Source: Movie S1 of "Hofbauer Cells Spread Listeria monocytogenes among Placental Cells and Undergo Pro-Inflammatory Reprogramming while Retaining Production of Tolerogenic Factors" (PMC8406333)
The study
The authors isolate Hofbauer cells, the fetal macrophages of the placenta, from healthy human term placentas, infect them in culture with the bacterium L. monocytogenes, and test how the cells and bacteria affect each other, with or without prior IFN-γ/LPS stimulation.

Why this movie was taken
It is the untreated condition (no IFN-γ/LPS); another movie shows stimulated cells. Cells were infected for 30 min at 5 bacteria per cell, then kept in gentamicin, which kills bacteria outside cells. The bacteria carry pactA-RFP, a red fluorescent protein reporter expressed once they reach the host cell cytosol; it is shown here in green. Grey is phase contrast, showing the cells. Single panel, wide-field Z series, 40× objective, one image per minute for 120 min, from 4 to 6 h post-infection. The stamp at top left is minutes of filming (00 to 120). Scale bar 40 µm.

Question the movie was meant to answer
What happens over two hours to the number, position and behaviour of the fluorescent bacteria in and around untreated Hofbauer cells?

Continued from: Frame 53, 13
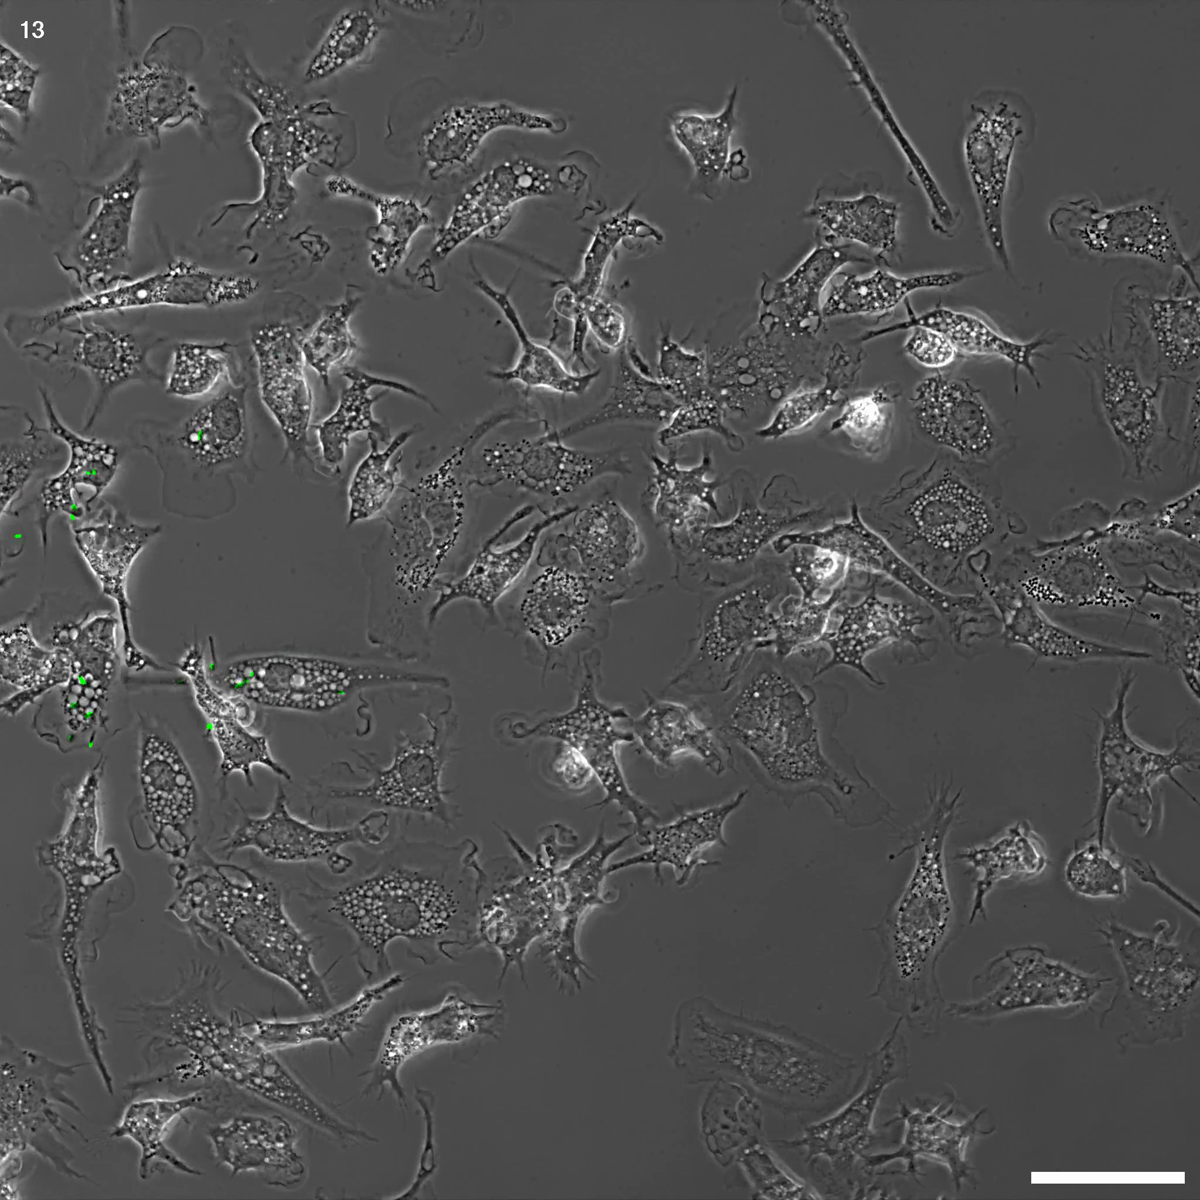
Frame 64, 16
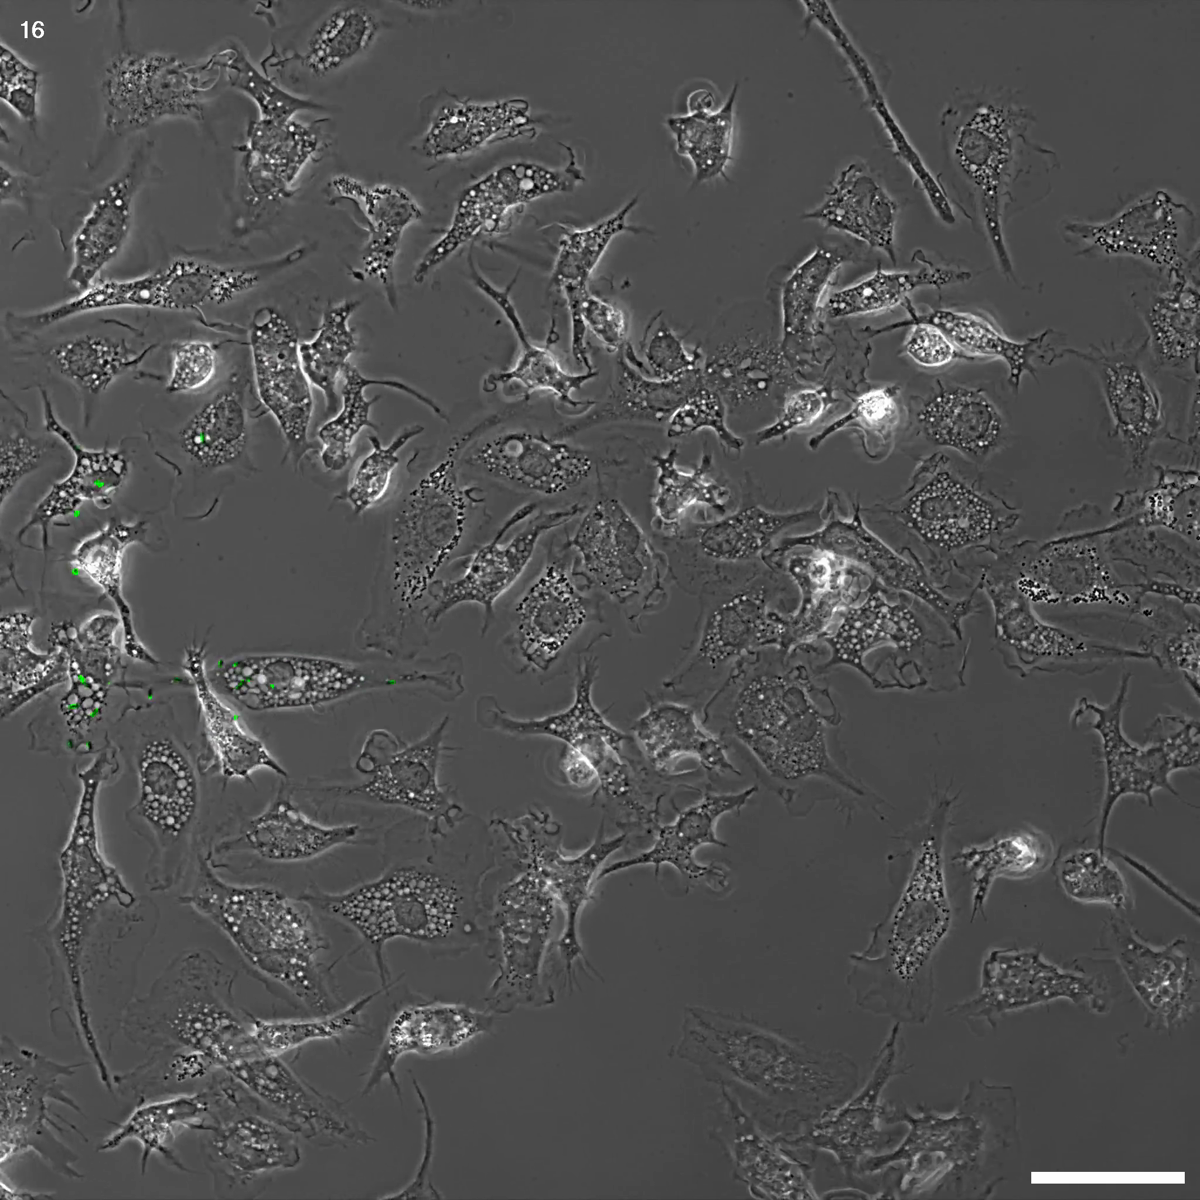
The elongated macrophage now gives the clearest evidence of directed bacterial movement. One bacterium leaves the vacuole-rich body and enters the long tapering process, advancing about 4-5 µm each minute over the three minutes while the cell stays nearly in place. That steady pace favours ActA-driven propulsion over diffusion or host crawling, although no actin tail is visible. By 16 a second, fainter signal lies farther along the process. Processes like this could bring bacteria to distant cells.

At the opposite end, signals appear along the thin strand between the touching neighbour and the vacuolated host. The strand aligns with the elongated cell and may be its process passing beneath the neighbour. The neighbour's own signal has shifted across its body, but internalisation remains unproven.

The ruffling macrophage contracts into a compact, phase-bright shape, with signal again at its edge; renewed contact or uptake is possible. The bacterium beside the large vacuole stays put as its host's lamella withdraws. There is still no clear bacterial growth.

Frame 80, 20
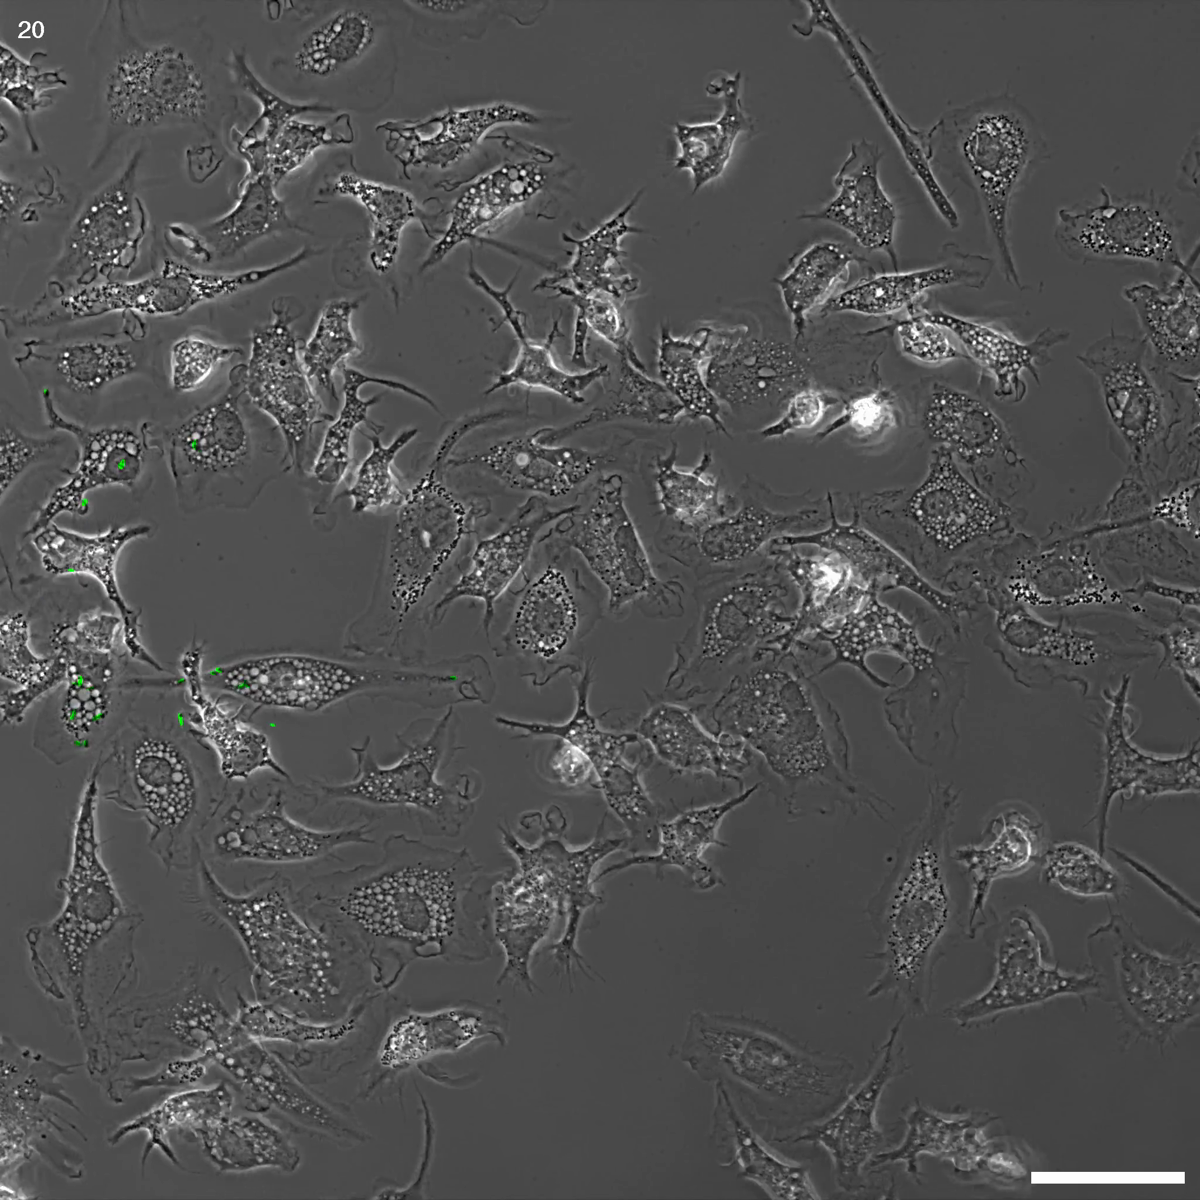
The elongated macrophage's cytosolic bacteria have now carried infection to the far end of its tapering process. Signal has advanced about 16 µm in four minutes, if it is the same bacterium, close to the roughly 4.4 µm per minute average of actin-driven Listeria in cell extract (PMC2699634), and slows beside the fan-shaped tip lamella. ActA-driven propulsion into a narrowing process remains the best explanation; no recipient cell touches that tip. The slender cell shows a similar redistribution: signal appears near its upper process tip by 18 and lies there at 20, while other bacteria stay in its body and lower process.

Around the neighbour touching the elongated cell's other end, bacteria now visibly trail tails. At 17 rods on both sides of it lead curved dark strands, and at 18 one sits at the end of a straight strand about 10 µm long, well beyond its margin. These are probably actin tails, inside protrusions too thin to resolve, so the signal at this cell's margin at 13 did not lead to stable infection. The ruffling macrophage re-spreads with faint signal still at its edge, but uptake is unproven. The vacuolated host keeps its cluster without clear growth.

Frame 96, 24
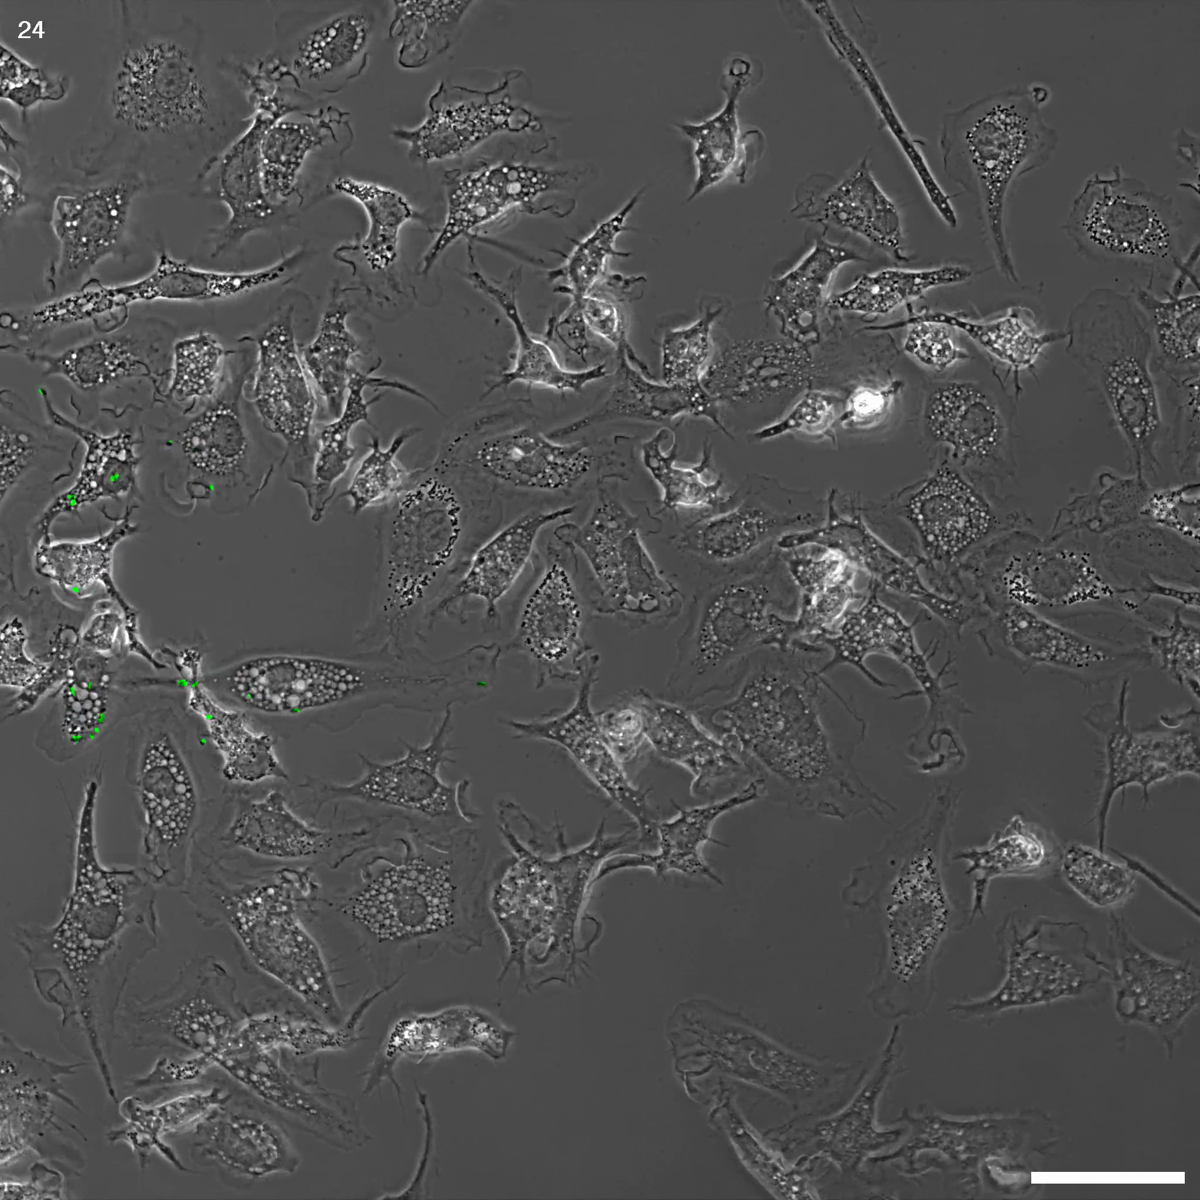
The macrophage with the large vacuole shows that a bacterium can switch quickly from parked to motile. Its signal stays beside the vacuole until 21, then by 22 lies about 10 µm away, just beyond the visible cell margin toward the slender cell. At 23 two signals flank a short dark strand there; by 24 one has come back about 4 µm, and a second signal has appeared at the host's lower edge, beside a dark loop. Actin-driven launch into thin protrusions that then partly retract would explain this, with the strands as probable actin tails. The bacterium does not reach the slender cell.

In the elongated macrophage, the distal bacterium advances about 8 µm to near the outer edge of the tip lamella, half its earlier pace. Bacteria at its opposite end have shifted to where its process crosses the neighbour, with further signals along that neighbour's side, so transfer there is possible but unproven. The vacuolated host has bacteria fanning out at its lower edge. Across the field, separate signals now number about 20, against about 15 at the start, a first hint of multiplication, though focus and declustering could contribute.

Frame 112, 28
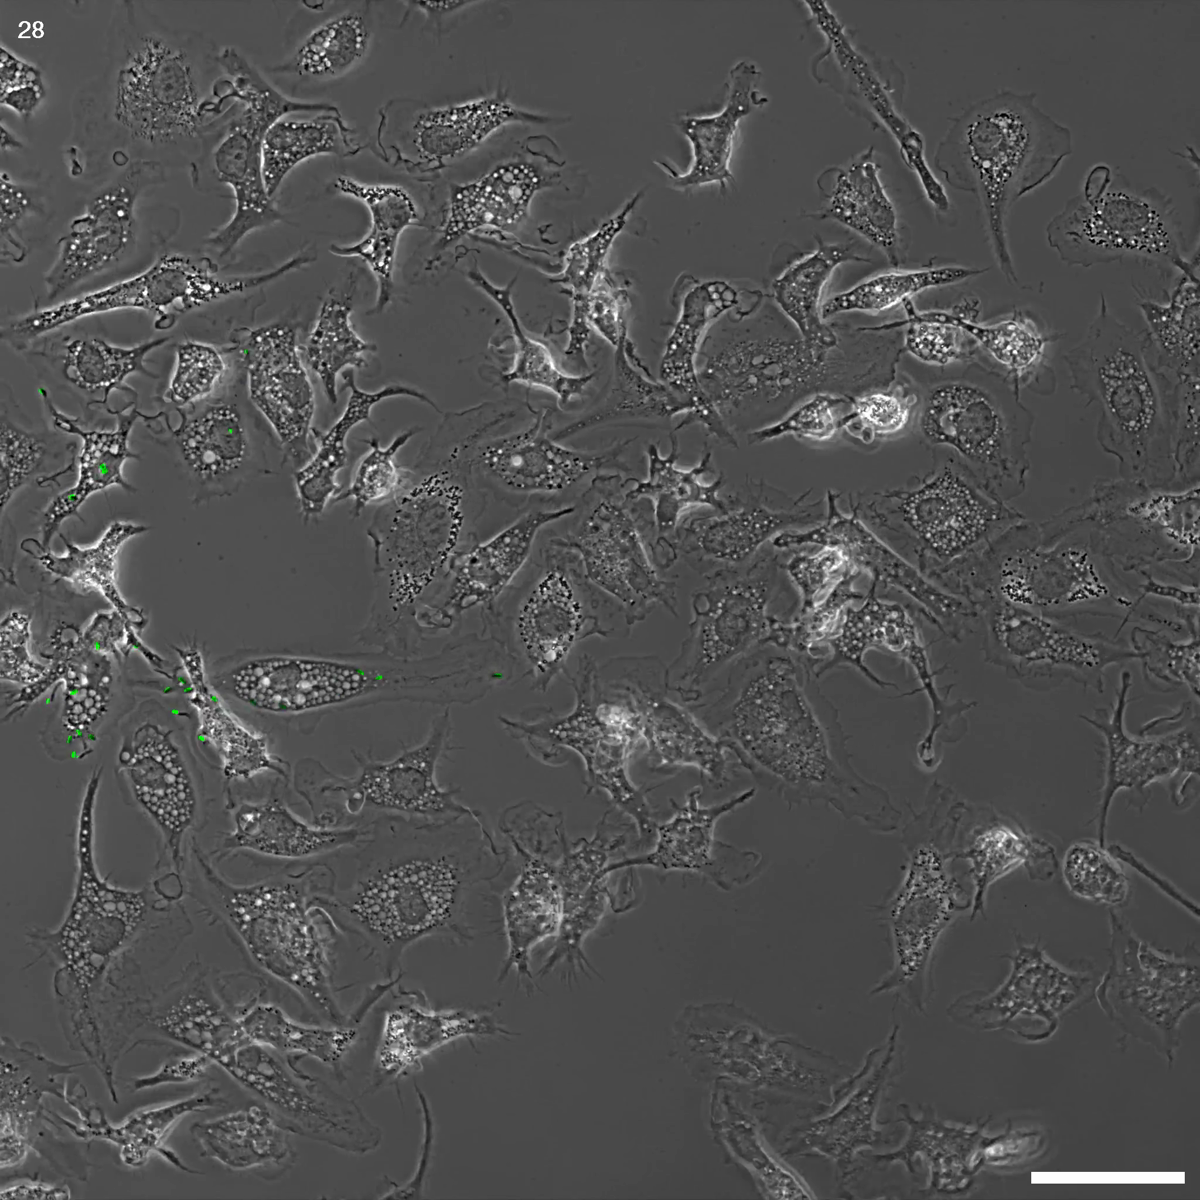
A bacterium from the vacuolated host now appears to enter the macrophage pressed against it, the best candidate for cell-to-cell spread so far. It leaves the vacuole cluster after 24, crosses the nuclear region at about 4-5 µm per minute, reaches the border at 26, and by 28 lies over the neighbour's body. The two cells overlap, so a position just beneath that body is not excluded. The same host also launches bacteria from its lower margin: from 25 rods there trail curved dark strands, probably actin tails in thin protrusions.

In the elongated macrophage, signal now lies where the body narrows into its process, as if more bacteria are following the first. That leading bacterium has slowed to roughly 1 µm per minute near the lamella's edge, perhaps because membrane resists actin-driven pushing. Around the cell's other end, rods lie along the rear process and beside the touching neighbour, one trailing a dark strand, favouring protrusions over settled infection there.

The macrophage with the large vacuole again has signal inside its body by 28, and a spot appears at the margin of the macrophage beside it. The ruffling macrophage's signal is lost. A bright, rounded, signal-free cell resumes ruffling, so it is still active.

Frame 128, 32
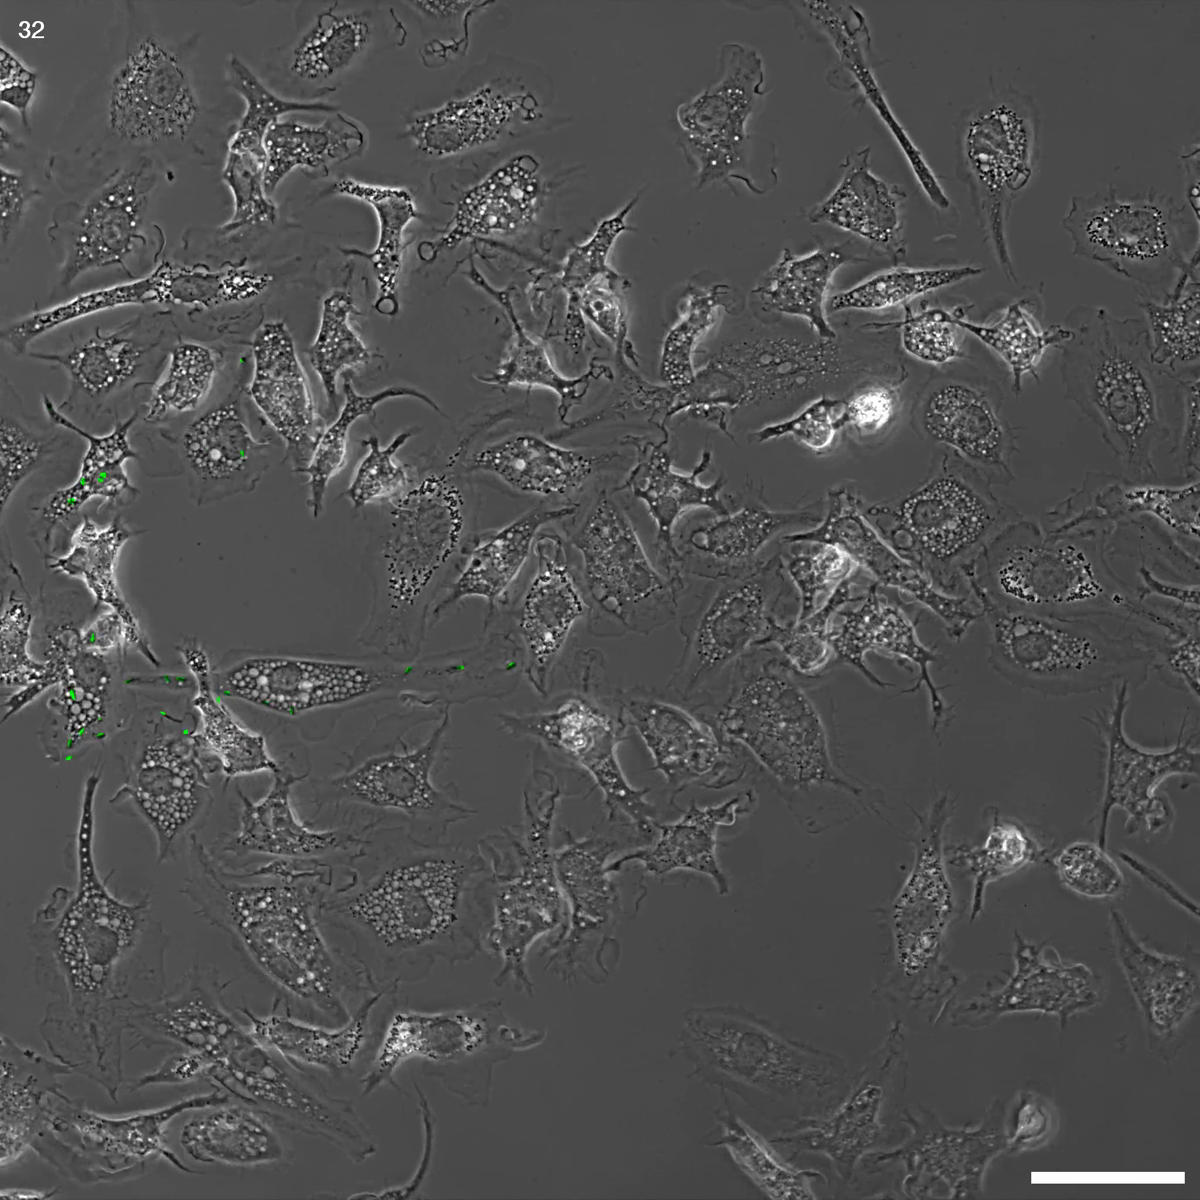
The elongated macrophage now has several cytosolic bacteria moving in file down its tapering process, so the route opened by the first bacterium is being used again. One follower advances a steady 5 µm or so each minute, and another enters behind it at a little over half that pace. The leader creeps only about 4 µm over the whole interval, near the lamella's edge. Different speeds within one nearly stationary cell favour each bacterium being driven by its own actin assembly over host flow, with membrane resistance probably slowing the leader. A reporter-negative macrophage lies several micrometres beyond it, without visible transfer.

At the opposite end, signals line up along the dark strand beyond the touching neighbour, so this is almost certainly the elongated cell's own rear process, and one moves about 6 µm along it toward the vacuolated host. The rod that entered the macrophage adjoining that host stays over its body, strengthening the case for spread there. More rods trailing dark strands circle the vacuolated host's lower margin.

The slender cell's upper-tip signal is fainter, and one appears outside its lower side on a dark strand, then disappears, while several remain in its body. The large-vacuole host's escaped spot lies just outside its neighbour. Signals are about 40% more numerous than at 00, so some growth now seems likely alongside dispersal.

